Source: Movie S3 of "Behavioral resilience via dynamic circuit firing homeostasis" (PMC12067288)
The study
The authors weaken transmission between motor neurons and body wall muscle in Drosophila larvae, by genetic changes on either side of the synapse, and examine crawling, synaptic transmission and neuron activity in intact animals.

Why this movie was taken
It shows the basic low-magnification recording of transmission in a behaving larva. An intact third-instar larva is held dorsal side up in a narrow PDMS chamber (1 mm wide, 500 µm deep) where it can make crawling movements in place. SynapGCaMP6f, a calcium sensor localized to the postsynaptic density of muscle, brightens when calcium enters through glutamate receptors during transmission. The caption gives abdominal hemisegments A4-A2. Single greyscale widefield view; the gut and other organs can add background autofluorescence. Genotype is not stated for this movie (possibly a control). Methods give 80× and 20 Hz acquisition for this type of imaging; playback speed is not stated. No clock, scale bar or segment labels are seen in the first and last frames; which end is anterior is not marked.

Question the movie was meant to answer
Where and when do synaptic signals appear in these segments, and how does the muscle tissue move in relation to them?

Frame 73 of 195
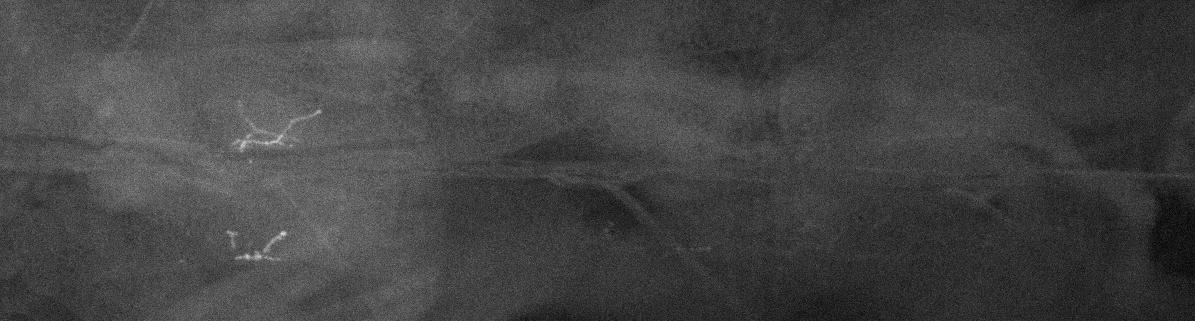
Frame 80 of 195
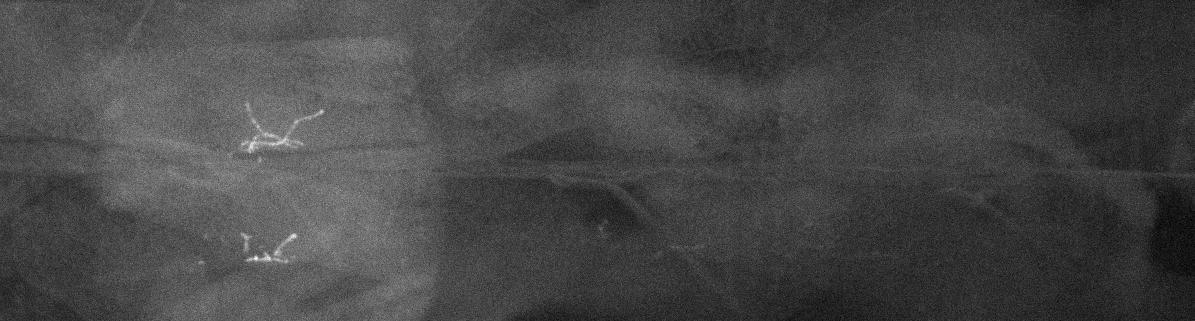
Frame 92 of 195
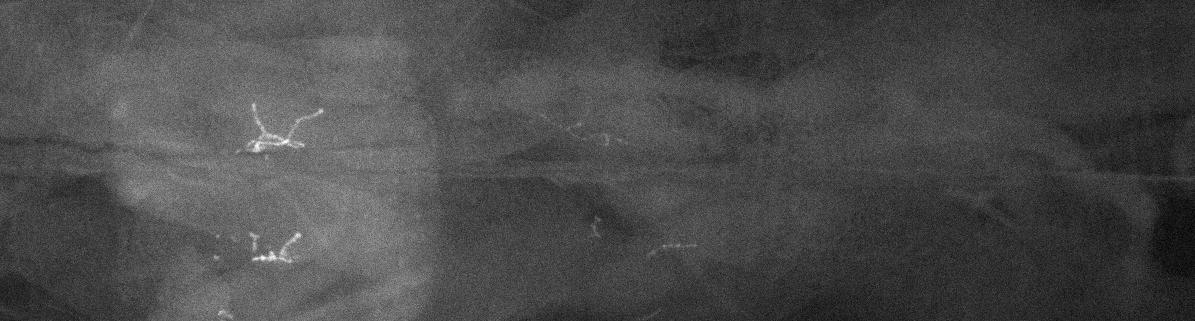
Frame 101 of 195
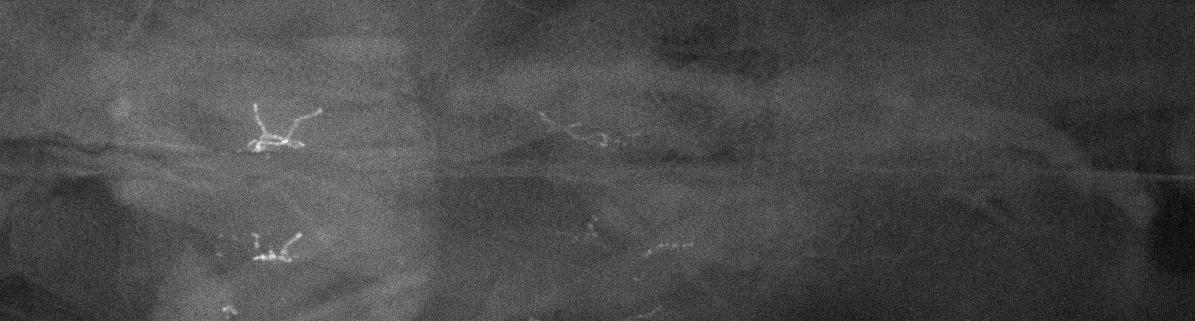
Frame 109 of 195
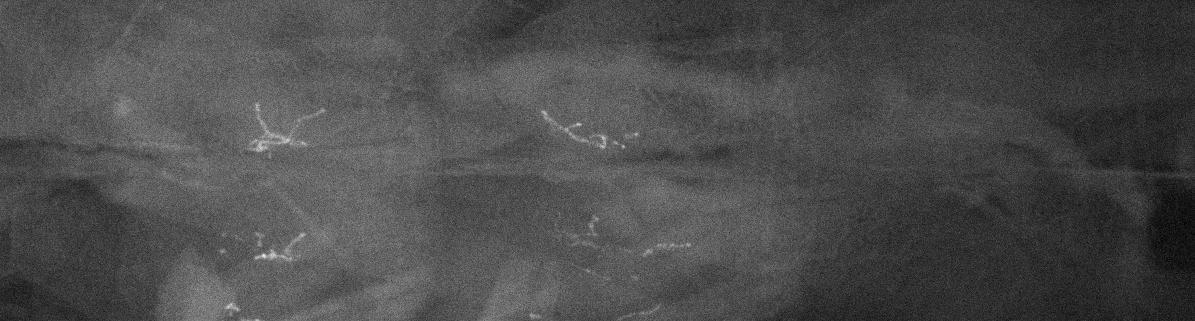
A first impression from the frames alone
Transverse-looking and main muscles start in a different order in each segment, as if the transverse wave spreads faster at onset. Seen: the block-like glow of the main muscles starts at about frames 73, 109-112 and 147, nearly even steps of about 35 frames. The glow of the lateral transverse-looking fibres starts at about 92, 104-106 and 128-134, steps of about 13 and 23-28 frames. These fibres therefore lag the main muscles in the first segment, slightly lead in the second and clearly lead in the third (frames 134-143 show them glowing while the main block is dark). Their glow ends at about 137, 167 and 188, so the switch-off steps are closer to those of the main muscles. Known: in other larvae transverse muscles are mostly recruited after longitudinal ones within a segment. Inference: the two muscle groups may be driven by waves with different intersegmental delays, so their phase drifts along the body. The notes recorded the lag and the lead but not this drift.

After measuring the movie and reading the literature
Side muscles' late start shrinks towards the head
In one forward crawling wave of one restrained fly larva, muscle fibres on the side wall began later than the dorsal muscles in the rearmost of three segments but about together with them in the front one; a second movie did not repeat the trend.

A crawling larva shortens its dorsal muscles in a wave from tail to head. Transverse muscles on the side wall usually join later in each segment. The first reader saw that order change along the body: side fibres late in A4, slightly early in A3, clearly early in A2.

First, what speaks against a general claim. This is one wave, in one larva, on one side, over three segments. Movie S2, the only other movie that can test it, shows a steady lag of about +4 to +9 frames in three segments and an unstable fourth. S2 sees the side wall edge-on, so it is a weak test, but it does not repeat. Repeated waves, fibre names and the other side could not be tested.

Within this wave, the shrinking lag is there. Across many regions the side fibres reached half height at frames 92, 105 and 130 and the dorsal muscles at 70, 110 and 145, giving lags of +22, -5 and -15. At 15% rise the lags were +33, +10 and +1. It fell at both steps at 4 of 4 thresholds, and junctions agree. Raw glow shows a smaller fall, +6, -4, -14.

Three parts need narrowing. The uneven first interval comes from a two-step rise in A4; at 15% the side steps are even, 23 and 21 frames. The lead in A2 holds for half-rise only: dorsal synapses there are already lit at 119-121, with the side junction at 117. And A4's side bout also ends late, with offset lags of +21, +5 and +9. So most of the drift is the whole A4 bout being late, and only the smaller A3-to-A2 change, no larger than the spread of dorsal onsets within A3, is confined to onset.

The cause is untested. Separate delays for the two muscle groups are possible (0.35). Ordinary variability of a slow wave, or a different, later fibre being the one visible in A4, would serve as well.

The paper measures only dorsal muscles 2 and 10 in this imaging. Fig. S3A seems to show this wave as a control at 20 fps, with side fibres unlabelled; Figs 4, 6 and 7 and the supplement text add nothing on transverse timing. The nearest result is Liu and colleagues, who found side muscles contracting synchronously in all segments while longitudinal muscles propagate (PMC10409504). Others state constant phase (PMC6572865) or report wide variation (PMC4637366). What is left as new is one example of a shorter, non-zero transverse delay.

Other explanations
(a) Ordinary variability of a slow wave about a constant average phase. For: S2 shows no trend; LT lag in isolated CNS is 42 ± 22 degrees, range 11-94 (PMC4637366); dorsal onset in A3 alone spans many frames. Against: the lag falls at both steps at 4 of 4 thresholds, but in one wave only. 0.4.
(b) Different fibres in A4. For: A4 shows one dome-shaped patch, while A3 and A2 show a posterior pair and then a further anterior fibre; A4 is late at both onset and offset, as a later-recruited fibre would be; muscles 8 and 18 belong to other groups than 21-23 (PMC6994239). Against: the patch sits in the same posterior place in each segment. 0.25.
(c) Phases compared unequally: half-rise of side glow against the late strong burst of dorsal muscles. For: A2 dorsal junctions were already lit at 119-121. Against: the lag also falls at 15% rise. It explains the apparent lead, not the shrinking lag. 0.1 as full account.
(d) Field edge, focus or scattered light. For: the A4 side junction first appears near the bottom edge; raw A2 glow rises while A3 is bright; raw and edge-based sizes differ. Against: the fibre region in A4 was in field and without outline at 66-72; edge contrast, which limits scatter, gives the larger drift. 0.1.
Rivals overlap and need not sum to one.

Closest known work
NEAREST: PMC10409504 (Liu et al. 2023, passages opened): LT2 contracts synchronously across A2-A7 between waves while longitudinal muscles propagate. Same: the two groups have different intersegmental lags, which implies changing phase along the body. Differs: free crawling, contraction length, zero lag. Left as new: a non-zero but shorter transverse onset delay within one restrained wave, seen once.
PMC6572865 (Kohsaka et al. 2019, passages opened): longitudinal first, phase stated constant intersegmentally; opposite to the drift.
PMC4980426 (Zwart et al. 2016, passages opened): transverse muscles lag by about 42 degrees, delayed by a GABAergic neuron; no drift along the body in passages read.
PMC4637366 (Pulver et al. 2015, passages opened): aCC to LT delay 2.1 ± 1.7 s in isolated CNS, range 0.34-7.9 s; wide variability.
PMC6994239 (Zarin et al. 2019, passages opened): muscle calcium groups F1-F4, muscles 21-23 last; crawls vary; no drift in passages read.
Heckscher et al. 2012 is cited by these; not found openly, not read.

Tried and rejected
My own earlier reading that switch-off hardly drifts came from raw glow; edge contrast contradicts it between A4 and A3, so it is withdrawn. S2 drift from fixed dorsal ROIs was not supported by matched ROIs. The reader's refuter, A4 fibres already lit out of view, is rejected for fibre glow (in field, no outline at 66-72) but not excluded for the junction at the field edge. Opposite side as replicate: no clear transverse fibres. Simple flank subtraction over-corrects A2. Repeated frames: none. Not runnable here: repeated waves, named fibres, neuron recordings.

